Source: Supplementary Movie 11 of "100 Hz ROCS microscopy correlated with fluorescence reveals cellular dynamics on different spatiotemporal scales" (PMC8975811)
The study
The authors improve rotating coherent scattering (ROCS) microscopy, a label-free laser-scattering method (about 160 nm resolution, 10 ms per image), and use it, partly with fluorescence, to film several kinds of living cells.

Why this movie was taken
It is one of three close-up regions used to examine filopodia of living J774 mouse macrophages; no drug treatment is stated. Left: ROCS image in false colour (dark to white = increasing scattered intensity); no fluorescent marker is shown. Illumination is evanescent (total internal reflection), so mainly the cell surface near the coverslip is imaged. Brightness reports light scattering from differences in refractive index, not a specific protein. Right: the same field processed to show edges of filopodia; the exact filter is not stated for this movie. Acquired at 100 Hz; the printed clock runs from 0.00 to 29.90 s. The file has 600 frames but only about 300 distinct, so displayed images seem to be about 0.1 s apart, with repeats; whether they are averaged or skipped is not stated. Scale bar 1 µm.

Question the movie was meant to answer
How, if at all, do the filopodia change in position and shape over tens of seconds, and does this differ along their length?

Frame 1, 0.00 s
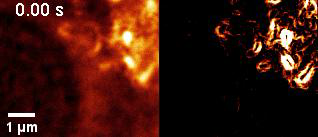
A J774 macrophage is exploring the glass with its edge. Filopodia are thin membrane fingers built around bundled actin filaments. In other cells, formins and Ena/VASP add actin at the tip, fascin cross-links the bundle, and actin flows rearward at the base, so the balance of assembly and flow sets whether the finger grows, stalls or shortens. Macrophages use them to touch, bind and pull in particles. The shaft can also bend, driven by thermal forces, by motors in the cortex at its base, or by adhesion that holds one part while another moves. Comparing base, shaft and tip over 30 s should help show which parts are held and which are free.

At this first moment the cell margin lies beside nearly empty coverslip. The strongest scattering comes from compact, elongated bodies about half a micrometre to one micrometre long on the cell side, probably short filopodia, ridges or dense contacts close to the glass. Weaker, short segments and a small curved structure lie farther out, and may be filopodial stretches that dip into the evanescent field, their continuations being too high to scatter. A faint sheet beyond them may be thin lamella. A single frame cannot show motion, or prove which segments belong to one filopodium.

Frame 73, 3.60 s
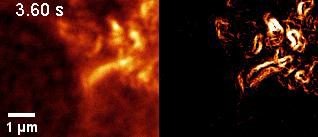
A filopodium extends its visible outer part along the glass, then swings about its inner end. Until 1.2 s there is a compact body with a weak segment beyond it. By 1.6-1.8 s the gap closes and a continuous shaft spans both, supporting the earlier idea that separate segments can belong to one filopodium. The segment's outer end has meanwhile been moving outward, by about 0.8 µm over the first 3 s. That is about 0.25 µm/s, several times faster than filopodial extension measured in other cells (about 0.05 µm/s, PMC5651867), and the gap closed within a few tenths of a second. Tilting of an existing finger down into the evanescent field is therefore more likely than assembly alone, though some growth could be included.

The shaft is thin and nearly straight at 3.0 s. By 3.6 s it is an arc, its visible outer end displaced about 0.7 µm sideways while the inner end barely moves. This suggests a held base and a free, flexible distal shaft, driven perhaps by cortical actomyosin, thermal forces or both. The inner spot also dims as the shaft brightens, as expected if a steep finger lies down. Nearby bodies reshape in place, while a short segment between them and the edge hardly moves, perhaps because it is attached.

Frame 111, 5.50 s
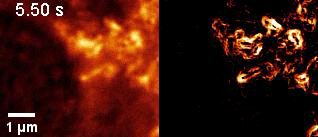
The filopodium stops swinging at its outer end, and its inner half now changes most. From 3.9 to 5.5 s the visible outer end stays within about 0.1-0.2 µm, while the shaft broadens into a diffuse band by 4.85 s, then breaks up. By 5.5 s only about 1 µm of thin, nearly straight outer shaft remains, with a weak spot inward of it. The outer part has probably touched or stuck to the glass, while the inner shaft lifts out of the evanescent field. Loss of actin seems less likely, given the speed. The broad band could be membrane beside the shaft or fast motion smeared by averaging. The earlier picture of a held base and free distal shaft therefore does not hold throughout.

The short segment I thought might be attached bends after 4.6 s, weakening that idea. By 5.5 s a strongly scattering cluster about 1 µm wide occupies its site, appearing within 0.3 s, so a ruffle or folded filopodia probably dropped toward the glass.

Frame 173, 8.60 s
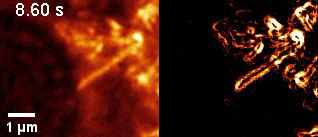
The filopodium brings its inner shaft back down to the glass. Its outer part stays continuously visible, so the inner part probably had lifted rather than lost its actin, as suggested earlier. At 6.0 s the shaft is visible again for about 1.5 µm, with its inner portion angled toward the cell. It then shortens inwardly and arches gently through 7.55 s. Between 7.55 and 8.6 s roughly 1 µm more appears, leaving a nearly straight shaft about 2.6 µm long that reaches a strongly scattering body, possibly its root. Straightening could reflect tension from the cell or simple recoil of the stiff actin bundle.

The visible outer end creeps about 0.3 µm outward and sideways over these 3 s. It is therefore not firmly anchored; it may slide while weakly attached, and slow tip growth is also possible at this speed.

The neighbouring cluster thins mostly by 6.0 s to a hooked strand that keeps changing, consistent with a brief ruffle or folded filopodium leaving the glass.

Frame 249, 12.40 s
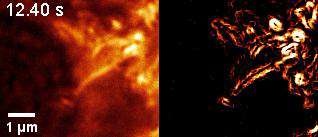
The filopodium now holds its middle shaft almost still while both ends change. From 8.6 to 12.4 s the middle shifts by no more than about 0.2 µm, so this stretch probably rests on or weakly sticks to the glass. The visible outer end meanwhile advances about another 0.2 µm in the line of the shaft. That makes about 0.4 µm since 5.5 s, or roughly 0.06 µm/s, close to filopodial extension measured in other cells (about 0.05 µm/s, PMC5651867). Slow tip growth is therefore a reasonable reading, although sliding, or more of the tip settling onto the glass, would look the same.

A faint, bent stretch also extends about 0.6 µm past this end at 10.5 s, is gone by 11.15 s, and at 12.4 s a separate spot lies near the same place, where a spot had already flickered around 4 and 6.3 s. A flexible distal part probably dips in and out of the evanescent field there, so the visible end may not be the true tip. The spot could instead be another protrusion.

At the base, the single strongly scattering body becomes several between 9.85 and 11.15 s, leaving two by 12.4 s, one of them elongated along the shaft's direction. Cortical actin and membrane may be folding there, or neighbouring protrusions may be settling onto the glass; scattering cannot separate these. The neighbouring hooked strand has become a smoother arc.

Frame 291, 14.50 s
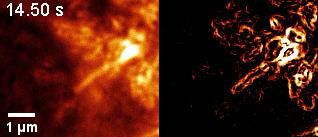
The filopodium now flexes between two steadier ends. From 12.4 to 14.5 s its visible outer end stays within about 0.1 µm, so its slow advance has paused. The shaft is straight at 13.1 s, bows sideways by roughly 0.2 µm at 13.45-13.8 s, with a gap opening near the root, and is straight again by 14.5 s. The middle is therefore not as firmly stuck to the glass as I suggested. Slight pushing or slack from the cell side could buckle the actin bundle and tension could straighten it, though thermal bending is also possible. At 14.15 s the shaft looks broad, then is thin 0.35 s later. This resembles 4.85 s and suits fast motion or passing membrane better than lasting thickening.

At the root, one body brightens and lengthens along the shaft's direction by 13.1 s, and this persists. Cortex or membrane has probably settled or folded closer to the glass; actin accumulation cannot be excluded. The neighbouring arc loses its sharp outline, so it has probably lifted or dispersed.

Beyond the filopodium, off its axis, a faint patch appears over previously bare glass within a few tenths of a second around 13.1 s and stays, about 1 µm long. This is probably another existing protrusion coming down to the glass, since it did not extend there visibly from the cell.

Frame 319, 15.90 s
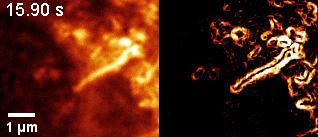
The filopodium's inner shaft repeatedly moves toward and away from the glass while its visible outer end stays put. The shaft scatters strongly as far as the root at 14.95 s, weakens by 15.45 s, and is strong and continuous again by 15.90 s, yet its outer end shifts no more than about 0.1 µm. Actin assembly and loss would be unlikely to reverse this fast, so cortical movement or thermal bending probably rocks the stiff bundle through the evanescent field. At 15.90 s the shaft is gently curved, turning more steeply into the root, so its inner part remains flexible.

The root stays strongly scattering throughout, but it is compact at 14.50 and 15.45 s and narrows into the shaft when the shaft brightens. Its shape thus follows the shaft, which favours changing tilt for these quick changes; the slower build-up of scattering there since about 9 s could still include gathered actin or membrane. Nearby, a compact cortical spot brightens within 0.25 s, probably a fold or ridge nearing the glass. The faint patch beyond the filopodium persists and by 15.6 s resolves into two stronger spots about 0.7 µm apart, so this probable second protrusion has come closer to the glass at two places.

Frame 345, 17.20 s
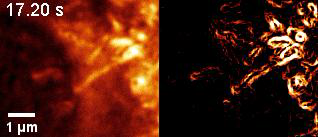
The filopodium again draws most of its shaft away from the glass while keeping its sideways position. Most of the change occurs between 15.90 and 16.35 s: the shaft weakens, its steep inner bend straightens, and strong scattering becomes confined to a thicker body at the root. Its outer end then stays within about 0.1 µm, although it too dims by 17.0 s. Being steady sideways therefore need not mean that it is stuck to the glass. The whole bundle may have risen slightly as the cortex tilted its root, its own stiffness limiting sideways bending. A change in coherent scattering with height could exaggerate the dimming.

The two faint spots beyond the filopodium persist here and appear joined as a bent strand about 1 µm long by 17.2 s. This strengthens the idea of one separate protrusion touching the evanescent field at two places. The cortical spot that brightened earlier fades, partly returns and then disperses, so that fold or ridge was short-lived.

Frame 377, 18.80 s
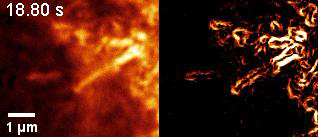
The filopodium brings its root and inner shaft closer to the glass again, partly reversing the earlier lift. By 17.45 s the compact root body has become a strongly scattering stretch about 1 µm long, aligned with the shaft. It weakens as the shaft arches gently at 18.00 s, then returns by 18.25 s as the shaft straightens. The visible outer end again stays within about 0.1 µm, so the inner part mainly flexes and tilts, probably as the cortex shifts beneath its root. Membrane or actin gathering there cannot be excluded.

A spot about 0.6 µm beyond that end is clear at 17.45 s and gone by 17.75 s. It may be the distal filopodium dipping down, but it lies across the shaft's line, so it could be another protrusion.

The separate bent protrusion straightens abruptly around 17.3-17.45 s, its outer end stepping about 0.2 µm farther from the cell, and then remains about 1.3 µm long. Such a step suggests a stiff bundle unbending or lying flatter, as growth would be too slow. A parallel strand nearer the cell lengthens by 18.00 s, then largely disappears, too quickly for growth and loss of actin to be likely.

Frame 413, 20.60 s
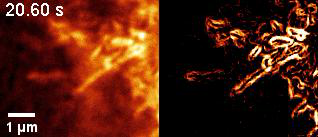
The filopodium keeps its outer end nearly fixed, within about 0.1 µm, while its root and middle change in turn. The shaft bows gently at 19.40 s as the root contracts into a compact, strongly scattering body. By 20.00 s the shaft is straighter and the root body again stretches along it. This repeats the earlier flexing and fits continued rocking at the base.

A second strand then sweeps across the filopodium. It brightens at the inner shaft from about 20.05 s and at 20.10-20.20 s splays off to one side, making a fork with the fainter outer shaft. By 20.30 s it lies along the shaft, so that about 1 µm looks broad and strongly scattering, and by 20.40 s it has largely gone. Its bright part shifts about 0.8 µm outward in 0.3 s, some ten times faster than myosin X travels along filopodial actin in other cells (about 0.25 µm/s, PMC5651867), so transport is very unlikely. A neighbouring protrusion or membrane fold probably brushed the glass beside the shaft and lifted again. The root dims abruptly as this strand leaves, which suggests that both belonged to one moving piece of cortex.

A compact spot where the strand had met the shaft is clear again at 20.60 s. A short strand nearby, faint since 19.10 s, sharpens by 20.60 s. The separate outer protrusion hardly moves.

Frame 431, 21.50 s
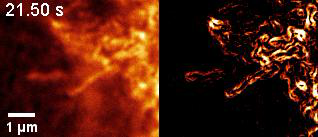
The filopodium loosens at both ends: its visible outer end advances about 0.2 µm, mostly by 21.20 s, while its inner part leaves the shaft line. Growth could almost account for 0.2-0.3 µm/s, but a brief bend of the tip at 21.20 s makes sliding, or more of a flexible tip dipping down, at least as likely. The inner shaft arches at 20.90 s. By 21.50 s the outer shaft, about 1.7 µm long, ends short of the root, and a thin strand runs slightly to one side of its line. The inner bundle has probably lifted or shifted with the cortex.

The compact spot beside the shaft fades by 20.90 s, returns at the same place at 21.05 s, then joins the short neighbouring strand at 21.20 s. This favours a fold or neighbouring protrusion over cargo moving rearward. Beyond it, scattered patches give way to a faint sheet with a straight margin, probably a thin lamella settling closer to the glass. The separate outer protrusion stays put.

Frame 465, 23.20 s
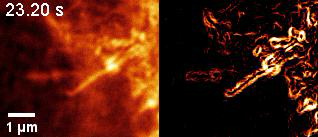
The filopodium brings its inner bundle back into line with the outer shaft, then rocks near its root. By 22.05 s shaft and root form one nearly straight, strongly scattering line about 3 µm long, so the inner bundle had probably lifted or shifted rather than disassembled. The outer end stays within about 0.1 µm of its new place, so the advance around 21.20 s is kept. It was not a brief flick of the tip.

Scattering is now mostly strongest at the junction with the short neighbouring strand, as at 22.65 and 23.20 s, but passes briefly to the root stretch at 22.90 s. Reversals within about 0.3 s at fixed places argue against cargo or actin flow. More likely, cortical movement tips the inner bundle and an adjoining fold toward the glass at different moments; interference in coherent scattering could exaggerate this.

The separate outer protrusion strengthens in its inner half and gains a faint cellward continuation around 22.4 s, while its outer half is unchanged. This suggests that it roots toward the lamella. The lamella's straight margin becomes notched, so its settling was only partial or brief.

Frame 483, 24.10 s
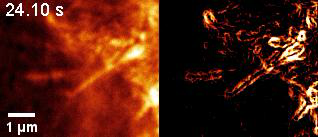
The filopodium shifts its contact with the evanescent field back from mid-shaft to the root. The junction with the neighbouring strand fades by 23.50 s and partly returns at 23.65 s. By 23.80 s, a wedge about 1 µm long at the root scatters most, and it stays strong to 24.10 s. The junction still varies without moving, which again fits rocking of the base better than transport along actin. At 23.50-23.65 s, two strands lie side by side between junction and root, roughly 0.3 µm apart. The neighbouring strand is therefore probably a second protrusion or fold that meets the shaft, so the brightest junction may reflect overlap. The outer shaft stays thin and straight, its end within about 0.1 µm.

Farther along the cell margin, a cortical body brightens strongly between 23.95 and 24.10 s. The scalloped edge beside it gives way to an oblique strand running toward the filopodium's root. A ruffle or ridge has probably dropped toward the glass; actin assembly alone is unlikely to be so fast. The separate outer protrusion stays put.

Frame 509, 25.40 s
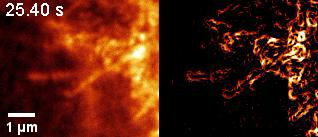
The filopodium keeps rocking near its root, then its shaft arches and scatters more weakly. Scattering jumps from root to junction by 24.30 s and back by 24.55 s, repeating the earlier alternation. At 24.75 s shaft and root form a nearly straight line; by 25.20 s the root is compact and intense and the shaft bows, its outer part steeper. At 25.40 s the shaft is fainter, especially toward the junction, yet its outer end is again within about 0.1 µm of its place. Slack from the cortex probably lets the bundle bend while part of it rises from the glass; thermal bending may add to this.

A strand about 1.5 µm long runs out from the margin beside the root at 25.20 s, but is absent at 24.95 and 25.40 s. Another filopodium or fold probably swept briefly through the evanescent field, since actin could not assemble and vanish so fast. The bright cortical body farther along the margin disperses from 24.55 s, so that ruffle's approach was short-lived. The separate outer protrusion stays put.

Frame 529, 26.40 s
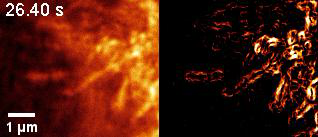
The macrophage brings a second finger or fold down beside the filopodium's root. At 25.90 s the margin there is only diffuse. By 26.05 s a strand about 1.2 µm long stands clear of it, angled away from the filopodium, and it is still present, slightly broader, at 26.40 s. Appearing within 0.15 s, it cannot have grown by actin assembly; an existing protrusion or ridge edge probably tilted into the evanescent field. It may be the strand glimpsed at 25.20 s, in which case that structure persisted out of view instead of disappearing.

The filopodium straightens from its arch by 25.75 s as its root scatters intensely. Scattering then shifts partly to the junction by 26.05-26.25 s, and both weaken by 26.40 s, while the outer end stays within about 0.1 µm. The base therefore keeps rocking, probably with the same restless cortex that lowered the new strand. The lamellar patches beyond the junction fade by 25.55 s, whereas the separate outer protrusion stays put.

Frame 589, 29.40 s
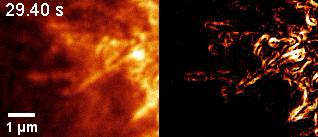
The macrophage takes the second finger away from the glass again, leaving bare coverslip beside the filopodium. The finger is sharp, straight and about 1.3 µm long at 26.90-27.0 s, which fits a filopodium or narrow ridge. It then blurs and shifts toward the margin and is gone by 27.30 s. A shorter strand stands at the margin at 27.5-27.7 s before compact, strongly scattering bodies line the margin until 28.40 s, then weaken. A loss this fast, several µm/s, exceeds the retraction speeds reported for macrophage filopodia (up to about 0.6 µm/s), so it probably lifted or folded back. The returning strand fits the same finger swinging down once more, though it could be a separate cortical ridge.

The filopodium keeps its outermost point within about 0.1 µm, but the shaft just inward of it fades, leaving the tip as a faint separate spot by about 27-28.5 s. That stretch has probably arched up while the tip still touches or sticks to the glass; thinning of the bundle there is also possible. At the base, the junction and root scatter about equally at 26.90-27.40 s and the root more at 28.40 s. Both weaken as the inner shaft bends at 28.90 s, before the shaft straightens and the root becomes intense at 29.40 s. The base is therefore still rocked, probably by restless cortex. The separate outer protrusion stays put.

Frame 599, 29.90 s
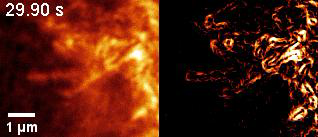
The filopodium rocks once more at its base while its outer end stays within about 0.1 µm. Its root is compact at 29.55 s, then joins the shaft in a nearly straight, strongly scattering line at 29.75-29.80 s. By 29.90 s the outer shaft is fainter, and two strands run side by side from root to junction. This again suggests that a second protrusion or fold meets the shaft there. Farther out, a compact spot in the lamella sharpens from 29.75 s, probably as membrane nears the glass. The separate outer protrusion stays put.

Over 30 s, the filopodium first swung at its visible outer end about a steadier base. After that the outer end hardly moved from moment to moment but crept outward, by about 0.8 µm between 5.5 s and the end, in two phases with a pause from about 12.4 to 18.8 s. Meanwhile the inner shaft and root flexed quickly. Restless cortex probably drives the fast motion, with bundle stiffness or weak adhesion steadying the outer part. The slow advance, about 0.05 µm/s while moving, suits tip growth. Without actin or adhesion markers, and with height affecting scattering, the movie cannot prove growth or separate these causes.

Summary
A macrophage filopodium is a membrane finger stiffened by bundled actin and rooted in a contractile cortex. It can lengthen or shorten at its tip, or bend and tilt as a whole. The evanescent field shows only parts near the glass, so a tilt can look like growth or loss. This filopodium's visible end moved outward about 0.8 µm in the first 3 s, too fast for assembly alone, and by 3.6 s had swung about 0.7 µm sideways about a steadier base. Its inner half left view by 5.5 s and had returned by 8.6 s. Two motions then ran together. The visible outer end crept outward by about 0.4 µm from 5.5 to 12.4 s, paused until 18.8 s, and advanced about 0.4 µm more by about 26.4-29.9 s. Meanwhile the shaft repeatedly bowed and straightened and the root brightened and dimmed in fractions of a second. Restless cortex probably rocked the stiff bundle; thermal bending may contribute. Around it, folds and fingers came and went: a strand swept across the shaft at 20.05-20.4 s, and a second finger settled at 26.05 s and was gone by 27.30 s.

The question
The filopodium changes position and shape, and unevenly along its length. Early, its outer part moves most (3.0-3.6 s). Later, its root and inner shaft fluctuate most (12.4-14.5, 17.2-18.8 and 20-24.6 s), while the outer part hardly moves sideways but its end advances about 0.8 µm in all, at about 0.05 µm/s when moving. This matches filopodial extension in other cells (about 0.05 µm/s, PMC5651867), so elongation at the tip is the likeliest reading. Sliding, or more tip lying near the glass, could still explain part of it. By 27-28.5 s the stretch just behind the tip has faded, leaving the tip as a separate spot. Height affects scattering, and this is one filopodium, so true length and cause remain unresolved.

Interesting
1. Strongest scattering sits mainly at the junction from about 22 to 23.7 s, then mainly at the root, with swaps that take 0.3 s or less. Root and junction are only weakly opposed over time, so this is no regular seesaw; cortical rocking could tip the bundle and an adjoining fold at different moments. I am moderately confident of movement, but not of its driver. Imaging actin and myosin alongside ROCS, with and without a myosin inhibitor, would test this; varying penetration depth would separate height from interference.

2. The separate outer protrusion appears abruptly near 13.1 s, steps about 0.2 µm outward as it straightens near 17.3 s, then keeps its outer end in place to 29.9 s, while a continuation toward the cell strengthens from about 22.4 s. It may be a filopodium with an adherent tip, or a retraction fibre, though its late arrival over bare glass favours a filopodium coming down. Confidence is low to moderate. Integrin or talin markers and less adhesive glass would help.

3. The second finger settles within 0.15 s, leaves within about 0.3 s, and a shorter strand returns briefly at 27.5-27.7 s. Fingers may persist unseen above the glass, making evanescent imaging misjudge their lifetimes. I am fairly confident it did not grow that fast; simultaneous volumetric membrane imaging would show whether it persists.

